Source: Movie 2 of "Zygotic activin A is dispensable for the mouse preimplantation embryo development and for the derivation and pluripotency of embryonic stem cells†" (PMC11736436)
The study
The authors made mice with a CRISPR/Cas9 insertion that stops translation in exon 1 of Inhba, the gene encoding activin A. They compare knockout, heterozygous and wild-type embryos cultured outside the mother, to separate the embryo's own activin A from that supplied by the reproductive tract.

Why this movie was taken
It belongs to the time-lapse comparison of preimplantation development, here apparently in the inbred C57BL/6/Tar background (Movie 1 being the mixed background). Three single embryos, each in its own round well, are shown side by side: InhbaKO/KO (left), InhbaKO/WT (middle), InhbaWT/WT (right). Imaging is greyscale transmitted light with no fluorescent marker. Zygotes were collected 24 h after hCG injection and cultured in M16 medium at 37.5°C and 5% CO2. Images were taken every 10 min; the printed clock runs from 0 to 94 h 20 min. Some frames in the file may be duplicates. Scale bar 50 µm. Genotypes were determined after filming.

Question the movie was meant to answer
How do the course and timing of development from the zygote onward compare between the three genotypes?

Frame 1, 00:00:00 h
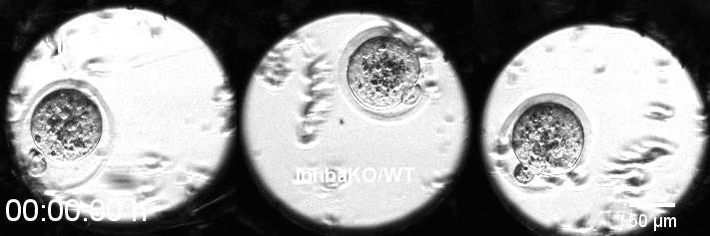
Each well holds a one-cell mouse embryo that is still running on proteins and mRNAs stored in the egg. A single rounded, granular cell sits inside its zona pellucida, the glycoprotein shell, and small polar-body-like cells lie beside it in the perivitelline space, the remnants of meiosis. At 24 h after hCG, zygotes normally carry two pronuclei and are replicating DNA or approaching first mitosis. I cannot resolve pronuclei through the granular cytoplasm here, so the exact stage is inferred from the collection time. No cleavage furrow is visible, and the three genotypes look alike.

Normally the zygote cleaves without growing, switches on its own genome mainly at the two-cell stage, compacts around the eight-cell stage, then pumps fluid to form a blastocyst with trophectoderm and inner cell mass. Activin A, a dimer of Inhba-encoded subunits, signals through activin receptors to SMAD2/3. Culture in M16 removes the supply from the oviduct and uterus, so the knockout should lack both embryonic and tract activin. Inhba-null mice die around birth, so its mother was probably heterozygous, and the egg may carry some maternal product. Any need for embryonic Inhba would therefore probably emerge after genome activation, as delay or arrest.

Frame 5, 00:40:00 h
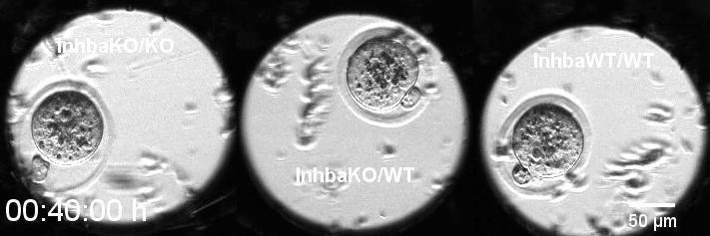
All three zygotes remain undivided through these 40 minutes, so first mitosis has not reached cytokinesis in any genotype. Each cell keeps its round outline with no furrow, and the polar-body remnants stay beside it within the zona.

The cytoplasm is not static: the granule pattern differs from one time point to the next while the cell outlines hold still. This probably reflects organelles and vesicles being stirred by actin and microtubules, although small focus changes could add to it. In the heterozygote, the dark granules stay concentrated centrally inside a paler cortical rim. In other mouse zygotes, mitochondria gather around the pronuclei, which could explain this, but no pronuclear membrane can be resolved here to confirm it.

The lack of a genotype difference is expected while stored maternal products drive the cell cycle, so it says little yet about any need for embryonic activin A.

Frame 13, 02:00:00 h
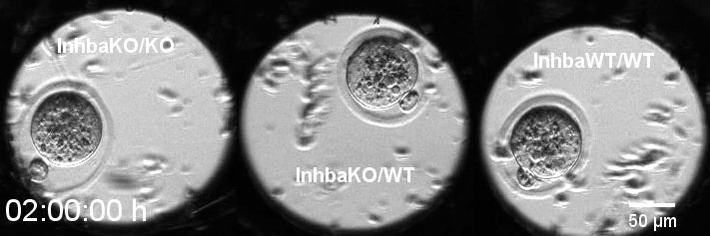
All three zygotes are still in the first cell cycle after two hours of culture, about 26 h after hCG. None has furrowed or visibly elongated, and each keeps a smooth round outline inside its zona. Delay is not yet a concern, because mouse zygotes in other work often cleave several hours later than this. The cells are probably in late S phase or G2, but without resolved pronuclei I cannot tell whether any has begun nuclear envelope breakdown.

The cytoplasm keeps reorganising while the cell surface stays still, which fits continuing cytoskeletal transport. In the heterozygote, the granule-rich centre and paler periphery persist with their details rearranged, so this is a maintained organisation of organelles.

The polar-body remnants in the knockout and heterozygote look somewhat rounder than before, perhaps through slight turning, relaxation or focus change. This has no evident bearing on development, and no genotype difference in timing has appeared.

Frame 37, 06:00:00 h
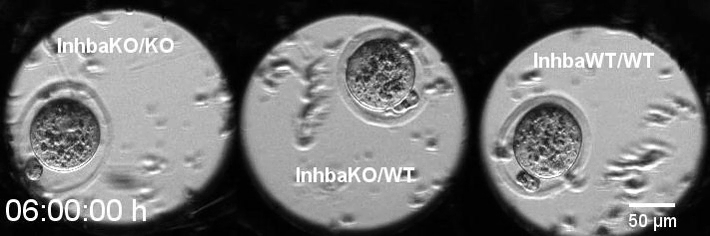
All three zygotes are still in their first cell cycle at about 30 h after hCG, with smooth, round outlines and no furrow. This remains within the usual range for first cleavage, so the knockout shows no delay relative to the others.

The knockout's polar-body remnant is not inert. By 02:40 it has pushed out a curved process toward the zygote; only a short stub remains at 03:20, a blunter process is out at 04:00, and the remnant is round again by 04:40. This reversibility suggests actomyosin-driven protrusion or blebbing in a small cell that keeps a working cortex, though early degeneration could look similar. The remnants in the other two embryos also change shape, so my earlier suggestion of turning or focus probably understated real cortical activity. It need not reflect loss of Inhba.

Inside the knockout zygote, dark granules gather into coarser clumps from about 04:00, probably organelle clustering. A smoother central patch appears by 06:00, but I cannot identify it as a pronucleus.

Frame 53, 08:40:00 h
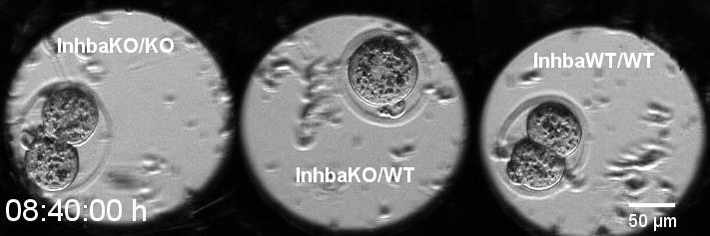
The wild-type and knockout zygotes complete their first cleavage, so loss of embryonic Inhba does not block the first mitosis here. The wild type is one cell at 06:00 and two by 06:10. The knockout is still whole at 07:00 and two cells by 07:20, while the heterozygote remains undivided at 08:40. This order does not follow Inhba dose and, with one embryo per genotype, probably reflects differences in fertilisation time and maternally driven cell-cycle timing.

Each division partitions the egg cytoplasm into two similar, smaller blastomeres without growth, as expected when an actomyosin ring cuts across the spindle midzone. The knockout's smoother central patch persists until shortly before cleavage. It may have been a spindle region excluding organelles, since the first mouse mitosis is known to last 90–120 min [PMC5575289].

The knockout's polar-body remnant sends out a second process along the zygote surface at 06:30–07:00, so its protrusive activity is recurrent. The knockout's daughters first overlap in view, then lie side by side by 07:50, so the pair has turned within the zona. The heterozygote's centre now looks paler and less granular, possibly an approach to mitosis, but no spindle is resolved.

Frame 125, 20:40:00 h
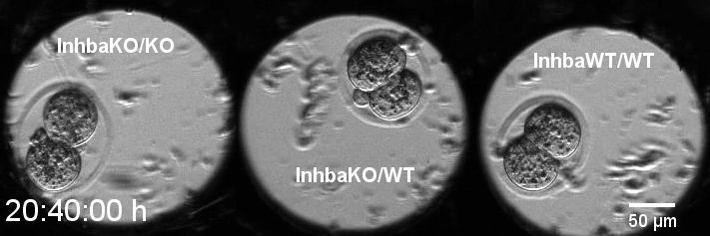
The heterozygote completes its first cleavage, and all three embryos then settle into the long second cell cycle. It is whole at 09:50 and furrowed by 10:00, with two separate, rounded blastomeres by 12:40, as cortical tension re-rounds the daughters. Its centre paled about 80 min before the furrow, which fits an approach to a mitosis that lasts 90–120 min in other mouse zygotes [PMC5575289]. It divides about 4 h after the wild type, and the knockout came between them, so timing still does not follow Inhba dose.

None of the six blastomeres divides again by 20:40, while their granules keep rearranging. This is not yet arrest: the knockout has been two-celled for about 13 h, and other mouse embryos typically spend around 20 h here, mostly in a prolonged G2. Major genome activation normally falls in this period, so effects of the embryo's own Inhba could begin from now, though transcription is invisible here. They may be small: other work could not detect embryo-derived Inhba mRNA, and found slower cleavage when Inhba was deleted in the oocyte [PMC12706470].

The heterozygote's polar-body remnant moves into the groove between the blastomeres by 14:40 and stays there, probably displaced by the new cell shapes.

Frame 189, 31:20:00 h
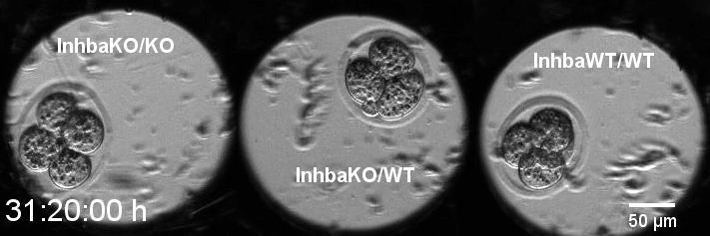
All three embryos leave the long second cell cycle, and the knockout reaches four cells with no sign of a two-cell block. The wild type begins by 28:30 and has split both blastomeres by 29:30, when the knockout has three cells and the heterozygote still has two. The knockout's first blastomere divides at about 29:00 and its second at about 30:20. The heterozygote's first divides at 31:00, so by 31:20 it has three cells, with one larger cell yet to divide.

The interval from first to second cleavage is about 22 h in the knockout, 22 h in the wild type and 21 h in the heterozygote, so the heterozygote's lag simply carries over from its later first cleavage. In other mouse embryos, passing this stage requires genome activation, so the knockout has probably achieved it without needing embryonic activin A, though maternal product remains possible.

The three-cell states show sister blastomeres entering mitosis independently, a normal asynchrony in mouse embryos. The daughters are smaller and still rounded, with distinct boundaries, so none of the embryos has begun compaction.

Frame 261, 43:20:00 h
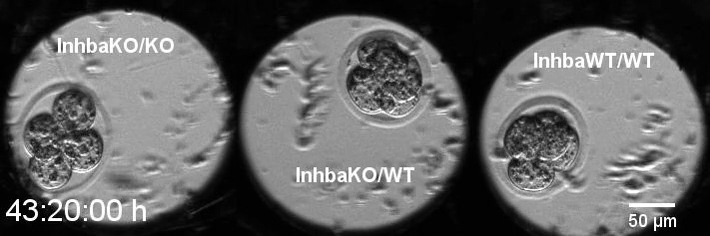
The knockout keeps four blastomeres through this interval, as the wild type does for most of it, so its stay here is not yet a delay. At 43:20 the knockout has had four cells for about 13 h and the wild type for about 14 h. The knockout's cells stay similar in size, shift from an open diamond into a tighter cluster between 35:20 and 39:20, and keep distinct outlines. This is probably adhesion and crowding within the zona, not compaction.

The heterozygote's last large cell divides at about 33:40, yet its uppermost cell already splits at 43:10–43:20, opening the third cleavage round. The wild type's upper cells spread and overlap between 37:40 and 43:00, which hides their borders, but its lowest cell is unchanged and no division is clear before about 43:20, when the outline grows new lobes.

The heterozygote therefore starts its third round only about 12 h after the second one began, catching up on its late first cleavage, while the knockout and wild type both take longer. This argues against slowing by Inhba loss at this stage, although one embryo per genotype cannot show that any of these lengths is typical.

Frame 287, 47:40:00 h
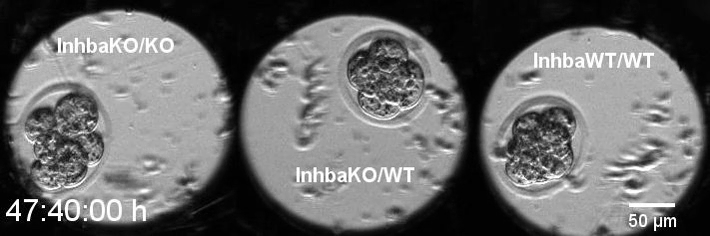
The knockout leaves the four-cell stage and enters the third cleavage round, only about an hour after the others. Its lowest blastomere gives two smaller daughters at 44:40, one of them overlapping the left-hand cell, about 14 h after it reached four cells. The right-hand blastomere follows by 45:50 and the left-hand one apparently by 47:40. The uppermost cell remains large, giving about seven cells. These staggered divisions again suggest that each blastomere runs its own cell-cycle clock, and they show that mitosis continues without embryonic Inhba, though residual maternal product remains possible.

The heterozygote and wild type also resolve into clusters of smaller cells, probably near eight each, although overlap prevents exact counts. The wild type's lowest blastomere divides at 44:30–44:40, almost together with the knockout's first, after roughly 15 h at four cells. The knockout therefore shows no real lag here.

The wild type's overlapping upper cells separate into distinct lobes, so their blurred borders were probably stacking rather than early flattening. Cell borders remain scalloped in all three embryos, so E-cadherin-dependent compaction, expected around the eight-cell stage, is not yet evident.

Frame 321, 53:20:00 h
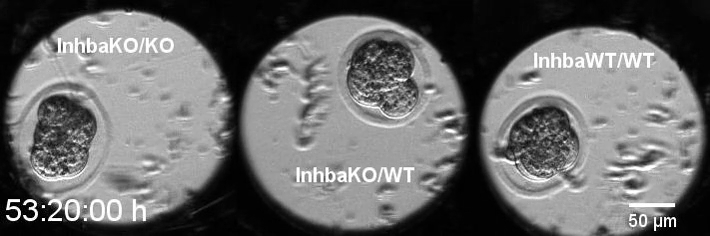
All three embryos begin compacting, and the knockout does so close behind the others, so loss of embryonic Inhba does not prevent this step here. The wild type loses its scalloped lobes and is nearly round by 51:30. The heterozygote smooths from about 49:30. In the knockout, the large uppermost cell is replaced by a smaller profile by 49:30, probably its division and so completion of the eight-cell stage. Its blastomeres then flatten together from about 50:30, leaving a waisted but continuous outline by 53:20.

In other mouse embryos, actomyosin tension at the outer cortex draws blastomeres together while E-cadherin maintains their contacts. Accompanying apical-basal polarity prepares outer cells for a trophectoderm fate. Neither tension nor polarity is visible here.

Between 52:20 and 53:20 the heterozygote pushes out one rounded lobe. This could be a blastomere rounding for the fourth cleavage, or one losing adhesion; whether it reintegrates should help distinguish them.

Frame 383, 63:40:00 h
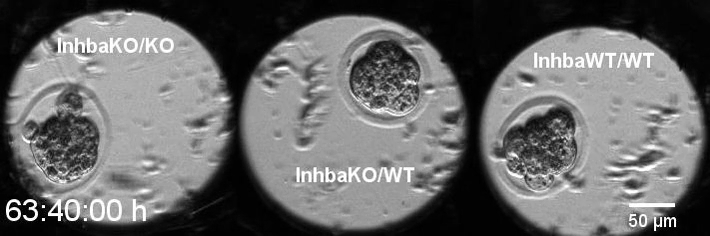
All three embryos spend this interval as compacted morulae, and their cells repeatedly lose and regain close packing, probably as blastomeres round up for the fourth or fifth cleavage. The knockout's waist is gone by 55:00, so it completes compaction without embryonic Inhba. It bulges out small cells at one end by 59:10 and has smoothed them in by 60:40. The heterozygote's first lobe is joined by several others at 55:50; these are mostly drawn in by 60:00. This reintegration favours mitotic rounding over lasting loss of adhesion. The wild type pushes out distinct lobes by 62:00, and some have been drawn back by 63:40.

In the knockout, a broad swelling grows at the upper end from about 62:50 and pinches out as a dark rounded cell at 63:40. It could be dividing or being excluded; whether it rejoins should help tell. The smaller body beside the embryo from about 55:50 is probably a polar-body remnant turned into view, though an extruded fragment is possible. A similar small body is seen beside the heterozygote.

No embryo shows a blastocoel, so fluid pumping has not visibly begun, and no clear genotype delay is evident.

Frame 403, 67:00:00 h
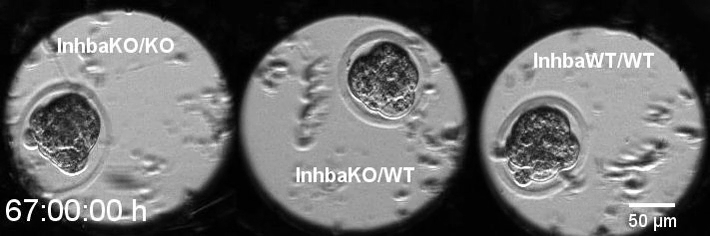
The knockout morula takes its protruding cell back, so mitotic rounding or a transient loss of contact now looks more likely than exclusion. The cell's contact broadens by 64:10, it merges into the outline by 64:50, and the surface is smooth by 65:50. The main mass moves toward the cell and away from the opposite zona, as if renewed adhesion and cortical tension pulled the two together, so embryonic Inhba is not needed for this recovery here. By 67:00 a different cell bulges from the opposite end, marked off by a bright boundary, probably the next blastomere to round up.

The other genotypes show the same cycling. The wild type draws in its large upper lobe between 65:50 and 66:30 while smaller rounded cells persist at its lower edge, and the heterozygote becomes more lobed by 67:00.

The knockout's bright boundary could be a cell border or a narrow fluid gap, but no embryo has a clear, expanding blastocoel. No genotype delay is apparent.

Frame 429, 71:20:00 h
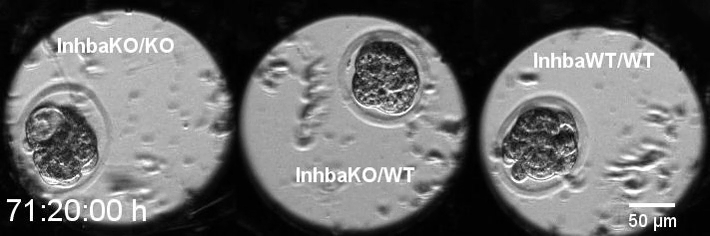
The knockout is probably starting to form its blastocoel, the first of the three to do so. A clear pocket with a thin, curved outer wall appears at one side of its dense cell mass by 69:10, becomes distinct by 70:40 and is larger by 71:20. In other mouse embryos, outer cells pump sodium through Na⁺/K⁺-ATPase, water follows, and tight junctions hold the fluid in. A second small pale patch at 69:50 is no longer distinct by 70:40, perhaps because small lumens merged. A swollen cell or vacuole remains possible until the cavity expands further.

The cell bulging at the knockout's opposite end broadens back into the mass and its bright boundary fades, so that line was probably a cell border, not early fluid.

The heterozygote becomes lobed and then re-smooths without a clear cavity. The wild type keeps a small rounded body at its edge, about the size of its polar-body remnant and on the same side, so it is as likely to be that remnant as an outer cell. It shows only a narrow bright gap elsewhere. Embryonic Inhba loss therefore causes no visible delay in the apparent start of cavitation here, though single embryos cannot show acceleration.

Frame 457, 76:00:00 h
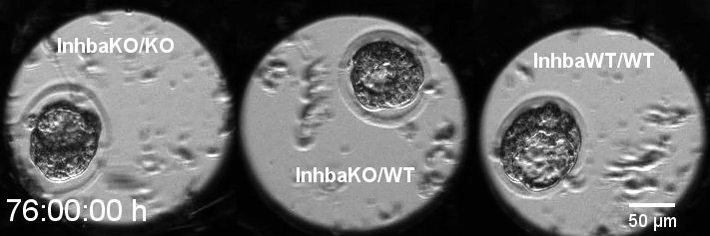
The wild type now starts a blastocoel and overtakes the knockout in visible cavity size. Its bright internal gap widens from 72:50, and a clear pocket with a thin outer wall bulges at its lower end by 73:40. By 76:00 a pale region fills much of that half, leaving denser cells opposite, as expected when trophectoderm pumps ions and fluid inward and lumens merge. The small rounded body at its edge, a polar-body remnant or an outer cell, is no longer distinct by 76:00; it may have been flattened or hidden as the outline filled out.

The knockout's pocket spreads into a broader pale zone by 72:50, which favours cavitation over a swollen cell, but then gains little. Slow pumping, leakage or turning of the cavity out of view could explain this; a need for Inhba cannot be inferred from it.

The heterozygote stays dense until 75:10, then rounds up with a pale central patch by 76:00, possibly its first lumen. All three genotypes therefore appear to begin cavitation within about seven hours, in no order of Inhba dose.

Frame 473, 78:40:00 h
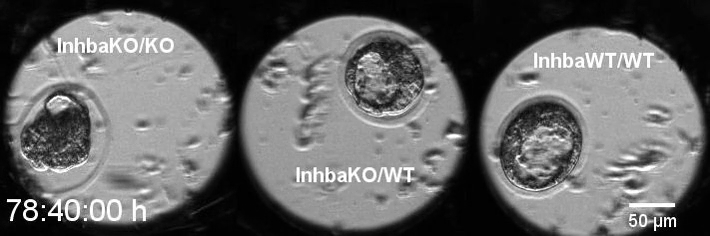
The heterozygote and wild type consolidate their blastocoels, while the knockout fails to hold a comparably large cavity. The heterozygote's central patch was probably its first lumen, since it becomes a distinct off-centre pocket by 77:20 and enlarges through 78:40, with dense cells massed to one side. In the wild type, rounded compartments within the pale region give way to a more continuous cavity ringed by cells, consistent with small lumens merging under continued ion and water transport.

The knockout's pale zone dwindles by 77:20. A sharper clear pocket then appears at the same end by 77:50 and bulges out as a thin-walled dome by 78:40, while the dense mass becomes lobed on its other side from 78:10. Fluid may have leaked through immature or transiently opened junctions, perhaps as outer cells divided, then begun to refill. Turning of the embryo or one swollen cell could look similar. This is the clearest genotype difference so far, but brief collapses also occur in normal embryos, so whether the dome expands matters.

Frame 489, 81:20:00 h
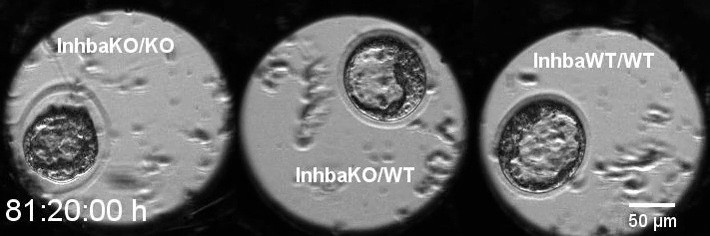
The knockout loses its thin-walled dome abruptly, between 79:00 and 79:10, and shows a cavity elsewhere, so the dome was not the start of a steady refill as I had suggested. Only small, ragged cells or fragments remain at that end. A pale patch appears centrally at the same moment, breaks into scattered bright spots, and by 81:20 forms several clearer compartments ringed by dense cells. The dome may have deflated through a leak, or been a swollen cell that burst. The main mass does not shrink as it vanishes, so the embryo may instead have turned, bringing the same cavity face-on; these cannot be separated here. The lobed outline also rounds up, as if the outer cells were resealing and small lumens were filling. Embryonic Inhba therefore does not seem essential for cavity growth.

The heterozygote's cavity expands steadily, leaving a sharply bounded crescent of dense cells on one side, probably the inner cell mass. The wild type's cavity widens too. Both nearly fill their zonae, whereas the knockout remains small within a wide perivitelline space, now behind in expansion.

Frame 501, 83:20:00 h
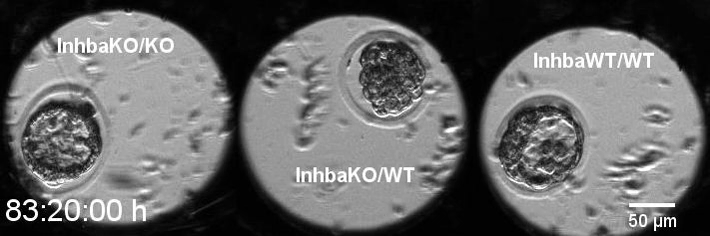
The heterozygote's blastocyst abruptly collapses, losing its cavity between 83:00 and 83:10 after hours of expansion. Its mean diameter falls from about 97 to 80 µm, roughly 40% of its volume if spherical. Its cells contract into a dense, lobed cluster and leave a wide perivitelline space inside an intact zona, so this is not hatching. Fluid probably escaped through a breach in trophectoderm tight junctions, while cortical tension and elastic recoil pulled the wall inward. Rounded cells bulge into the cavity from 82:20, and one is sharply outlined against it at 83:00. They could be trophectoderm cells rounding for mitosis, which can loosen junctions, although turning of the embryo could also bring cells into view.

The wild type contracts ten minutes later: dark rounded cells bulge into its cavity from 82:50, and between 83:10 and 83:20 it shrinks slightly and becomes scalloped but keeps its cavity, suggesting a smaller leak. Two contractions so close together in separate wells could be chance or a shared disturbance of the culture. The knockout instead fills out modestly, its pale compartments broadening across the centre, which supports continued fluid accumulation.

Cavity loss is therefore not specific to the knockout, weakening my earlier reading of it as a genotype difference. Whether the heterozygote re-expands will separate normal pulsing from failure.

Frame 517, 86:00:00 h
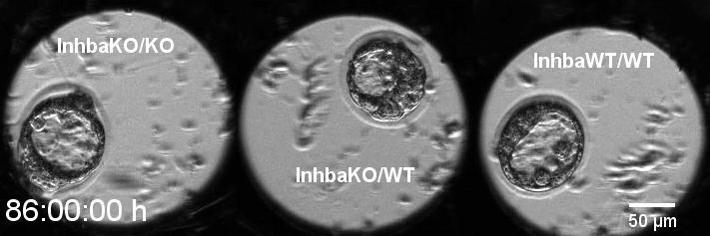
The heterozygote begins refilling its blastocoel, so its collapse was a reversible pulse, not failure. Its lobes flatten by 84:10, small bright spaces appear by 84:40, and a single off-centre cavity is clear by 86:00, with dense cells massed opposite and the perivitelline space narrowing. Fluid was lost within 10 min but takes more than two hours to return, which fits a junctional leak followed by resealing and slow, Na⁺/K⁺-ATPase-driven refilling.

The wild type smooths its scalloped outline by 83:50 and its cavity becomes more continuous, with a dense crescent, probably inner cell mass, along one side, so any leak was small and brief. The rounded cells that appeared before its contraction still line its cavity at 86:00. That is longer than a mitosis should last, so some of them may not be dividing, which weakens mitotic rounding as the cause.

The knockout gains most: its separate compartments become one broad cavity ringed by cells by 86:00, probably through lumen merging. Its expansion lag is therefore shrinking, which argues against an essential role for embryonic Inhba in cavitation. A granular clump persists outside its cell ring, near where the dome was lost, and is probably excluded cells or fragments.

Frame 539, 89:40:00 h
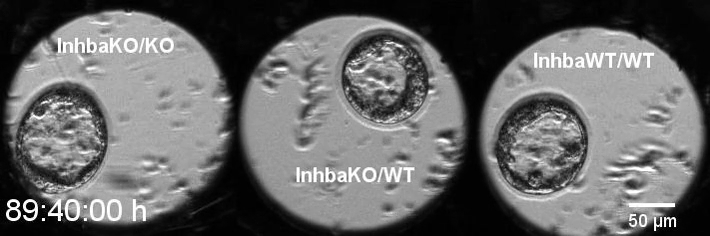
All three blastocysts are now expanding together, and the knockout has made up its lag: its cavity widens until the embryo fills the zona and the gap at its upper side has closed by about 88:30. By 89:40 it is about as large as the wild type, so this embryo can sustain fluid accumulation without its own Inhba. The excluded clump is probably being squeezed against the zona, since only a granular strip remains at that edge.

The heterozygote regains its rounded outline by 87:10, then keeps enlarging. Its dense cell mass thins from a broad block into a crescent, probably as trophectoderm stretches and the inner cell mass is pressed to one side, although slow turning may contribute. This steady gain supports a resealed epithelium holding pressure.

The wild type expands more modestly, its cavity becoming rounder. No zona has been breached. In the knockout, dense cells border the cavity at both ends, so I cannot confidently identify its inner cell mass.

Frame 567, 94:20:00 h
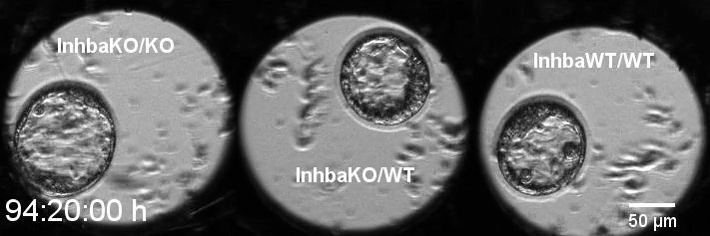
The knockout ends the movie as the largest blastocyst, although all three embryos leak a little fluid and recover. It already filled its zona, so its widening from roughly 102 to 114 µm must be stretching that shell. This takes sustained ion and water transport across a well-sealed trophectoderm, here without embryonic Inhba. Its gain is interrupted once, by a small abrupt shrinkage at 91:00 of about 5 µm in width. Its cavity ends almost at a thin cell rim.

The heterozygote pulses again: between 90:50 and 91:00 it shrinks and scallops, from about 101 to 89 µm, but keeps part of its cavity, rounds up by 92:00 and nearly fills its zona by 94:20. Its cavity looks angular beforehand, but no single rounded cell stands out as clearly as before its first collapse. Its dense crescent stays in place, consistent with inner cell mass.

The wild type contracts at 90:40–91:00 and again at 92:30, then smooths out. Rounded cells line its cavity throughout, so they do not by themselves predict a leak. All three shrink within 20 min in separate wells, so a shared culture disturbance is as plausible as independent junctional leaks.

None hatches. All three embryos thus reach expanded blastocyst with no lasting knockout delay, though single embryos, possible maternal product and unseen lineage defects limit that conclusion.

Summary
A mouse zygote starts on stored maternal products, cleaves without growing, activates its own genome, compacts, then pumps fluid inward to form a blastocyst. All three embryos completed this course outside the reproductive tract. First cleavage came at 06:10 in the wild type, about 07:10 in the knockout and 10:00 in the heterozygote. Second cycles of about 21–22 h followed, and all embryos had four cells by 34 h. The knockout stayed at four cells for about 14 h and the wild type for about 15 h; third cleavages began at 43–45 h in all three. They compacted at 49–55 h. As morulae, the embryos bulged out single cells and drew them back, probably because cells rounded for mitosis. Cavities appeared from about 69 h in the knockout, 73 h in the wild type and 76 h in the heterozygote. The knockout's early cavity dwindled, its dome vanished at 79:10 and it lagged, but it had caught up by 89:40. The heterozygote collapsed at 83:10 and recovered. By 94:20 all three were expanded, unhatched blastocysts.

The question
The movie answers partly. All three genotypes follow the same sequence, and timing differences do not follow Inhba dose: the heterozygote cleaves last, the knockout matches the wild type at the two-cell and four-cell stages, falls behind only in early cavity expansion (78:40–81:20), and ends largest (94:20). The two-cell stage (20:40), compacted morula (63:40) and final blastocysts show the shared course most clearly. This knockout therefore reached blastocyst without its own activin A or a tract supply during culture. One embryo per genotype cannot exclude modest delays. Maternal product carried in the egg remains untested here; in other work, deleting Inhba in the oocyte slowed cleavage, compaction and cavitation without lowering blastocyst yield [PMC12706470]. Cell number, lineage allocation and implantation competence are also unseen.

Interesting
1. Blastocysts in separate wells contract almost together: the heterozygote at 83:10 and wild type at 83:20, then all three between 90:40 and 91:00. The steps are clear and the imaging field does not move; the cause is open. A shared culture disturbance, mitotic rounding that loosens trophectoderm junctions, or chance could explain them. Rounded cells precede the first pair of contractions, but also persist for hours in the wild type without a leak. Logged temperature and gas, with H2B and ZO-1 reporters and a fluorescent dextran, across many wells, could separate these.

2. The knockout's dome vanishes between 79:00 and 79:10, leaving small cells or fragments outside, while a central pale patch appears. It may have burst or shed defective cells and resealed, or the embryo may have turned. Later expansion is clear, exclusion only probable. Three-dimensional imaging with membrane and nuclear labels, a cell-death dye and chromosome analysis of excluded cells, across many embryos of each genotype, would test this and any link to Inhba.

3. The knockout's polar-body remnant extends and retracts a process (02:40–04:40) and extends another at 06:30–07:00, suggesting a working actomyosin cortex. The movement is clear but its cause is not; early degeneration could look similar. LifeAct imaging, a viability dye and brief ROCK or myosin inhibition could distinguish these.

